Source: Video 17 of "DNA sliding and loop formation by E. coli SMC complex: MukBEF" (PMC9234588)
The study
The author uses single-molecule TIRF microscopy on purified proteins and DNA, with no cells, to study how MukB, alone or with MukE, MukF and ATP, interacts with DNA. Either the DNA or the MukB is fixed to a PEG-coated glass surface.

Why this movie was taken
It belongs to the assay with MukB on the surface. His-tagged MukB was mixed with unmodified phage lambda DNA (48.5 kbp), then captured on the glass by biotinylated anti-His antibody. The DNA has no chemical anchor of its own; the paper treats this molecule as circular lambda DNA held at several MukB tether points. The single greyscale panel shows DNA stained with Sytox orange (bright); MukB is not visible. TIRF lights only a thin layer at the glass, so DNA that floats away from the surface looks dim. A clock in seconds is printed, from 0.00 to about 83 s over 379 frames (about 0.22 s apart). Scale bar 2 µm.

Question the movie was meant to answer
How does a DNA molecule held by surface-bound MukB behave over time, and does its position, shape or brightness change?

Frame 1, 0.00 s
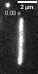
MukB is the SMC subunit of MukBEF, the complex that helps organise the E. coli chromosome. It dimerises through its hinge, and long coiled-coil arms connect the hinge to ATPase heads, where MukF and MukE join. Work on MukB shows that it binds DNA and can bridge segments. Here the usual geometry is reversed: antibody fixes MukB to the glass, and lambda DNA stays only where MukB grips it. Lambda's complementary 12-base overhangs can anneal, which explains how the molecule could be circular. The experiment asks whether these grips are fixed or whether DNA can slip, be released or be pulled in, with Sytox orange reporting where DNA lies near the surface.

At the start, the DNA is stretched into a nearly straight rod about 4.7 µm long. Free lambda DNA would be a fluctuating coil of a micron or two, so MukB probably holds it near both ends, and perhaps between them. Full-length lambda is about 16 µm, so a circle pulled flat could span about 8 µm. The rod therefore fits two slack, unresolved strands side by side, though one frame cannot prove circularity. Strong staining along its length puts most of the DNA close to the glass. The separate compact spot may be another, collapsed DNA; its identity is unknown.

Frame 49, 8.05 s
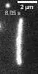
MukB keeps its hold on the DNA at both ends while thermal motion bends the stretch between them. The two tips stay within about 0.1 µm of where they began and the span remains about 4.7 µm, so this interval shows no release, no visible slippage of the ends and no shortening. The middle, by contrast, changes its bow about twenty times, by up to 0.2 to 0.3 µm to either side, and at 4.65 to 4.80 s it flips from one side to the other between consecutive frames. The bow in one frame barely predicts the next, 0.17 s later, which fits Brownian fluctuation of slack DNA far better than directed pulling.

This swing is larger than a MukB arm of roughly 50 nm should allow, which weakens the idea of a firm grip near the middle, though grips elsewhere remain possible. The middle also dims by about a quarter at 3.30 s and recovers by 3.50 s, probably because slack DNA drifted briefly away from the glass, out of the TIRF layer. Two strands are still not resolved, so circularity remains untested here.

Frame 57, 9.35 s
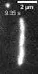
The slack DNA between the two MukB-held ends swings across to the opposite side. Its interior moves about 0.3 µm in 1.3 s, first losing its old bow, passing nearly straight at about 8.7 to 8.9 s, and bowing the other way by 9.2 s. The separate compact spot stays put, so this is motion of the molecule and not drift of the field. A reversal within about a second is what thermal fluctuation of a long, slack polymer should give, and nothing here requires ATP or active pulling.

The tips again stay within about 0.1 µm and the span near 4.7 µm, so MukB shows no release, clear slippage or shortening. DNA about 1 µm from the lower end joins the swing, then bends back sharply to the tip, so the grip there probably lies within that last micron. Staining remains strong along the whole length, so the DNA moved mostly along the glass. The strands remain unresolved.

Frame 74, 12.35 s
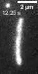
MukB still holds both ends while the slack DNA between them keeps reversing its bow. In three seconds the interior changes side at least seven times: it bows one way at 10.30 s, lies some 0.4 µm to the other side by 10.8 s, crosses and returns again by 11.5 s, flips within a single frame by 11.65 s and ends bowed that way at 12.25 s on the printed clock. Large reversals with no pause between them strengthen the case for thermal fluctuation over one-way pulling.

The tips remain within about 0.1 µm and the span near 4.7 µm, so MukB shows no release or reeling-in. The lower bend now points the other way and lies only about 0.6 µm from the tip, which places the grip there probably closer to the end than I could say before.

The rod swings without visibly splitting or widening much. If two strands lie side by side, they largely move together, perhaps because MukB bridges them, though limited resolution or saturated staining could hide a small separation.

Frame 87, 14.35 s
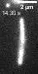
MukB keeps both ends of the DNA in place while the slack interior continues its thermal swings. The interior straightens by about 12.6 s, changes side several times through 13.3 s, swings back by about 13.65 s, then crosses again to finish 0.3 to 0.4 µm from where it began. The tips stay within about 0.1 µm and the span near 4.7 µm, so there is still no sign of release or reeling-in.

Sytox signal dips by little more than a tenth about 1 to 2.5 µm from the lower tip at 12.8 s and is back by 13.0 s, which rules out a lasting loss of DNA or dye there. The slack DNA probably lifts slightly within the TIRF layer. In the last frame the stretch about 2 µm from that tip looks blurred, but its total signal is not reduced, so sideways motion during the exposure, or two strands parting slightly, explains it better than lifting.

The blurred bright object entering at the field's upper edge is probably another DNA molecule drifting near the glass; it does not touch this one.

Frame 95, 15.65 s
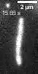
MukB keeps its grip on both ends while the slack DNA between them makes its largest excursion from the glass so far. At 15.5 s on the printed clock, Sytox signal falls and spreads over roughly 2.5 µm of the interior but stays strong at both ends, then recovers by 15.65 s. Recovery this fast argues against breakage or dye loss. The interior probably lifted out of the TIRF layer, which makes a tight surface grip within that stretch unlikely. The faint, widened signal could also mean two strands parting, as expected for a circle, or motion during the exposure; separate strands are not clearly resolved.

Sideways, the interior straightens, bows one way by 14.8 s, reverses by 15.0 s, and finishes about 0.4 µm from its starting position. The tips stay within about 0.1 µm and the span near 4.7 µm, so thermal fluctuation still suffices, with no evidence of release or reeling-in.

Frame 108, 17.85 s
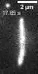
MukB keeps both ends of the DNA anchored while the slack interior lifts once more and swings across the line between them. At about 15.8 s Sytox signal falls by more than a quarter over roughly the central 2 µm while both ends stay strong, and it is almost fully back at 16.0 s. The stretch that faded just before at 15.5 s is the same one. It lies farthest from both end grips, where slack DNA should be freest to leave the glass, although parting strands could contribute to the blur.

The interior then bows by about 0.1 µm at 16.3 s and again at about 16.85 s, lies close to straight until 17.5 s and finishes bowed, 0.3 to 0.4 µm from where it began. The quiet second is no sign of a new grip, because the DNA moves off again within about 0.4 s.

The tips stay within about 0.1 µm and the span near 4.7 µm, so no release or shortening is visible. Circularity remains unresolved.

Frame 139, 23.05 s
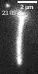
Free DNA twice drifts up to the MukB-held molecule without being caught in this interval. A compact molecule enters beside the interior at 19.50 s, lies next to its lower half by about 19.8 s and seems to touch it at 20.0 s, then fades to a haze by 20.15 s and leaves. The rod keeps its length and position, so neither the tethered DNA nor any MukB on it held the visitor. A second coil, bright to one side of the upper end at 21.3 s, is gone by 22.2 s. Another appears beyond that end at 22.85 s and by 23.05 s covers it with a diffuse signal about 1 µm across. One frame cannot tell a passing overlap from capture there; release of slack from the held molecule is less likely, because the rod beneath is unchanged.

The slack interior keeps up its thermal swings. Signal about 3 µm from the lower tip fades by about a fifth at 19.65 s and again at 22.2 s, recovering within a frame or two, so lifting from the glass reaches closer to the upper end than before. Both grips hold, with no sign of reeling-in.

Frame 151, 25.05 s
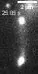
Part of the DNA between the MukB-held ends has probably broken and recoiled to both grips. At 24.65 s the rod is whole; one frame later, at 24.85 s, its interior has dropped to about a third of its Sytox signal and compact masses about 1 µm long sit at both ends, joined by a faint strand. By 25.05 s the link is a broad haze, while the neighbouring spot stays bright, so focus was not lost. At 24.03 s the interior also faded, but the ends then kept their narrow shape and the signal was back one frame later; simple lifting does not pile DNA at the grips.

Loss within 0.2 s suits breakage, perhaps dye-sensitised, with elastic recoil; SMC motors are far slower. The surviving link suggests that one side of a circle stayed intact. In another movie of this study, an open DNA loop lost one side in just this way. An internal grip letting go could also change tension, but would not by itself put DNA at both ends.

Passing coils overlap the upper end between about 23.35 and 24.0 s and come near again at 24.65 s, so they may add to the upper mass but not the lower. Both grips still hold.

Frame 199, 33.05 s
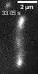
The MukB-held DNA still spans both grips, but as a thinner, slacker link with only about half its former Sytox signal. The interior approaches its old brightness only momentarily, as near 26.5, 30.9 and 32.5 s, and always falls back. Its sideways swings grow to more than twice their former size, reaching about 0.6 µm, so the remaining DNA is under less tension. Halved signal with looser motion fits one side of a circle broken and one duplex left between the grips. Lifting alone cannot explain eight seconds of it.

Free-ended tails probably hang from the grips: the lower mass shrinks at about 25.8 and 26.5 s and re-forms, and the upper end dims near 30.4 s and brightens again. If such a tail slid through MukB it would feed slack into the link, as the wider swings suggest, though sliding is not seen directly. Extra slack from an internal grip letting go remains a weaker alternative.

Another coil overlaps the upper end at about 25.4 to 26.0 s and moves off by 27 s. The neighbouring spot dims only from about 30 s, so focus did not cause the loss. Both tips stay within roughly 0.2 µm, with no sustained reeling-in.

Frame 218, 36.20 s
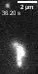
The upper MukB grip has given way, and the DNA is recoiling toward the lower one. At 35.50 s the molecule still reaches the upper site; at 35.70 s its tip is hooked sideways there; from 35.85 s the end retreats by about 0.6, 1.3 and then 2.3 µm by 36.20 s, when that site is dark and a mass about 2.7 µm long ends at the unmoved lower tip. That is roughly 5 µm/s. A loop-extruding SMC motor, Smc5/6, reels about 1 kb/s, some 0.3 µm/s (PMC10132971), so entropic recoil fits better than reeling-in.

MukB letting go, its antibody link failing, DNA breaking beside the grip, or a broken tail slipping out of it could each release the end; no bright remnant stays behind to favour breakage. Up to then the link keeps only about half its original Sytox signal, even after the neighbouring spot sharpens at 34.7 s, so defocus is not why it is dim and loss of one strand still fits.

A bright coil beside the lower tip at 34.35 s overlaps it by 34.5 s and lies apart again at 35.0 s, so it was probably passing DNA. A fresh overlap at 35.5 s also clears, with no lasting capture.

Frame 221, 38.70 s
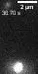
The DNA has recoiled fully and collapsed around its lower MukB grip. At 36.35 s on the printed clock the bright mass is still nearly 3 µm long, with a faint upper tail; by 36.50 s the tail is gone, and by 36.70 s one compact mass about 1.2 µm across is centred within roughly 0.4 µm of the old lower tip. The whole recoil has therefore taken about a second.

A coil spread to both sides of its anchor is what a singly held lambda should form. Lambda relaxes within tenths of a second in watery buffer, so lost tension suffices, with no need for MukB reeling or bridging. The second mass briefly beyond the tip at 36.50 s could be the coil swinging past its grip, or passing DNA.

The lower MukB probably still holds, but a released coil might linger this briefly. The neighbouring spot also fades, so slight defocus may widen the coil's halo.

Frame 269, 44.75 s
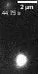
The DNA now behaves as a loose coil held by the remaining lower MukB grip, with most of its length free to move. Over the eight seconds its centre stays between about 0.1 and 1.1 µm from the old lower tip, usually within 0.5 µm, whereas a free lambda coil would typically wander several micrometres. This is strong evidence for a tether over a lingering, released coil.

The free part reaches out and comes back. The coil is about 2 µm long at 40.70 s; from 42.50 to 42.90 s it extends sideways for more than 2 µm to the field edge while its other end stays by the grip, and by 43.05 s it has withdrawn, rounding up to about 1.2 µm by 44.75 s. Such reversing extensions fit thermal motion of a singly held chain, perhaps helped by a brief current; MukB shows no steady compaction or recapture of DNA at the upper site.

Between about 37.85 and 38.35 s the coil dims while the neighbouring spot is fairly sharp, probably because it rises in the TIRF layer, and by 38.50 s it is bright again, so no DNA or dye was lost. A patch beside it at 37.0 s is probably passing DNA.

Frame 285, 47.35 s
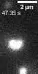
The DNA still behaves as a coil held by the one remaining MukB grip, while a second DNA molecule drifts in from the side. From 45.05 to 46.50 s on the printed clock, the held coil wanders around the old lower tip and to the field edge, staying within roughly 1 µm of that tip. DNA already shows at the side of the field from about 45.1 s. At 46.70 s a haze enters there while another lies near the grip; by 46.85 s the first is compact and bright, and by 47.35 s it lies about 1 µm further in, a step that free diffusion of lambda DNA can explain.

Both masses are visible in the same frames, so the upper one is almost certainly a separate molecule. At 47.20 s they stretch along a common line with a small gap between them, then round up apart by 47.35 s, the lower one about 0.7 µm from the old tip. They may have touched or been drawn out by a brief current, but nothing shows MukB joining them or recapturing DNA.

The held coil also dims at about 45.9 s while the neighbouring spot is fairly sharp, probably because it sits above the glass; brightness alone does not measure compaction here.

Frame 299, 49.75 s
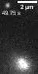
The two DNA molecules seem to change places, so it is no longer certain which one, if any, the last MukB grip holds. The lower mass becomes a haze at 47.50 s well over 1 µm from the old lower tip, and by 47.70 s the signal on that side is at the field edge, about 1.8 µm away, where it remains until about 48.2 s. Meanwhile the upper mass fades at 47.70 s and its haze moves down, about 1 µm from the tip at 48.00 s, so the coil near the grip at 48.20 s is more probably the newcomer than the original molecule.

The grip region then shows only shifting haze from about 48.4 to 49.2 s. A bright coil re-forms there from 49.55 s and by 49.75 s is about 1.3 µm across, centred within about 0.3 µm of the old tip. The neighbouring spot stays sharp from 47.70 s, so DNA left and re-entered the TIRF layer.

Return to this spot suggests that a tether survives and that the held coil merely stretched aside. The alternative is that the last grip failed near 47.5 s and either molecule has wandered back. Nothing shows MukB-driven compaction or recapture.

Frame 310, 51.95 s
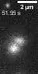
A DNA coil moves away from the last MukB site, either free at last or a visitor passing over it. The coil near the old lower tip dims at 50.10 s on the printed clock, is bright again at 50.25 s, and is only haze by 50.40 s. The haze spreads away from the tip by 50.85 s, a coil sharpens about 1.3 µm off at 51.05 and 51.35 s, and by 51.55 s a bright, two-lobed mass lies about 2 µm away, leaving almost no Sytox signal at the grip. The neighbouring spot stays sharp, so the coil lifted out of the TIRF layer and came back elsewhere.

A singly held lambda coil should rarely centre so far from its anchor, whereas free lambda can diffuse 2 µm within two seconds without a motor. This weakens the single-tether reading. With two molecules recently present, the moving one could be the visitor while the held coil floats out of sight above the glass, and a brief stretch is also possible. The lobes, about 1 µm apart, could be one extended coil or two overlapping molecules; nothing shows MukB bridging or recapture.

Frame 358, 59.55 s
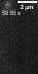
The DNA has left the surface, and neither MukB site holds visible DNA any longer. First two molecules part company. One coil crosses away from the grips between 51.85 and 52.35 s and fades at the far side by 52.55 s. A second is visible from about 51.7 s, brightest at 52.05 to 52.20 s and only about 0.8 µm beyond the old lower tip, then sinks to a faint patch by 52.70 s. The second may be the held coil, so the last grip could have survived until then; the crossing coil was probably unattached by this time.

From 52.85 s to the end of the interval no bright coil appears anywhere in the field. The neighbouring spot is sharp until about 56 s and again near 57.6 to 58.5 s, so defocus cannot explain the loss, although it may contribute around 57 s and after 58.7 s. Earlier gaps in bright DNA at the grip lasted about a second, so almost seven seconds of darkness means the last grip has most likely failed. A faint haze below the lower grip at about 54.2 s could be departing or passing DNA. Whether MukB let go, or left with the DNA after its antibody link failed, cannot be seen.

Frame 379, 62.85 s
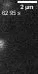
Neither MukB site regains visible DNA in the last 3.4 s, so the lambda molecule has most likely come free of the surface for good. The tether region stays dark in every frame to the end, which stretches the absence of a bright coil there to about ten seconds, far longer than any earlier disappearance that reversed. The neighbouring spot remains faint and broad, so slight defocus could hide weak Sytox signal, though probably not a strongly stained coil at the glass.

Free DNA still visits the field. A compact mass appears at one side at 62.20 s, about 4 µm from the old lower tip, and a faint haze lies about 1.5 µm further in by 62.35 s. A separate haze lingers at the opposite edge from about 62.2 s, and in the last frame, at 62.95 s on the printed clock, a compact mass sits there, cut off by the field edge. These may be one or two molecules, and either could be the released DNA returning. Such brief appearances fit free diffusion and show no capture by MukB.

The movie thus shows thermal swinging, sudden loss of part of the DNA between the grips, failure of one grip with recoil, then probable loss of the second, with no sustained MukB-driven shortening.

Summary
MukB, fixed to the glass through an antibody, holds lambda DNA without any other anchor, so the DNA's movement reports how well MukB grips. From 0 to 24.65 s the DNA spanned about 4.7 µm between two fixed ends, while its slack interior flicked from side to side by up to 0.2 to 0.3 µm, often between consecutive frames. Between 24.65 and 24.85 s the interior abruptly lost most of its Sytox signal and DNA gathered at both grips. The remaining link kept about half the original signal until the upper grip failed, and swung more than twice as widely. The upper end let go between about 35.5 and 35.85 s, and the DNA recoiled into a compact mass at the lower end by 36.70 s. It then behaved as a singly held coil, once stretching more than 2 µm sideways at 42.5 to 42.9 s. A second molecule arrived at about 46.7 s, after which identities are uncertain. The lower grip probably failed somewhere between about 47.5 and 52.7 s. Both sites stayed dark from 52.85 s to the end at 62.95 s; the masses at the field edges at 62.20 and 62.95 s are passing or returning DNA.

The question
The movie answers most of this. MukB-held DNA changes position, shape and brightness: stable ends and a fluctuating interior to 24.65 s, a lasting loss of interior signal from 24.85 s, release and recoil at 35.7 to 36.7 s, and empty sites after 52.85 s. Shortening came in one abrupt step after tension was lost, far too fast for a known SMC motor, with no sustained reeling-in. Brief fades are ambiguous, because lifting from the glass, defocus and passing molecules also alter brightness, but the change at 24.85 s persisted while the neighbouring spot was still sharp. The movie does not resolve two strands, show DNA sliding through MukB, or show what failed at each grip. Free DNA repeatedly touched the held molecule, as at 20.0 and 34.5 s, and was never seen to stay.

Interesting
First, the interior signal halved at 24.85 s while both ends held and gained DNA. One side of a circle probably broke, leaving the other side between the grips. Another movie of this study shows an open loop losing one side with the same result, coils at both flanking grips. My confidence is moderate; the signal was partly saturated before the change. Varying laser dose, using covalently closed circles and calibrating DNA content from unsaturated signal would test it.

Second, the grips failed one at a time, roughly 12 to 17 s apart, and no bright DNA remnant remained at the upper site. MukB releasing DNA, its antibody link failing, or a broken free end slipping out of the grip seem likelier than a second break; confidence is moderate that it was not breakage and low on which. Fluorescent MukB, or MukB attached covalently to the glass, would show which, and dwell times across salt and ATP conditions, on intact and cut DNA, would test MukB's part.

Third, the rod swung without clearly splitting, although the later halving suggests it held two strands. MukB might bridge them, but limited resolution and similar tension could look the same; confidence is low. In the open loop of the sister movie the two sides were well apart. Sideways flow with higher resolution, or DNA labelled at defined sites, with and without MukB on the strands, would test this.

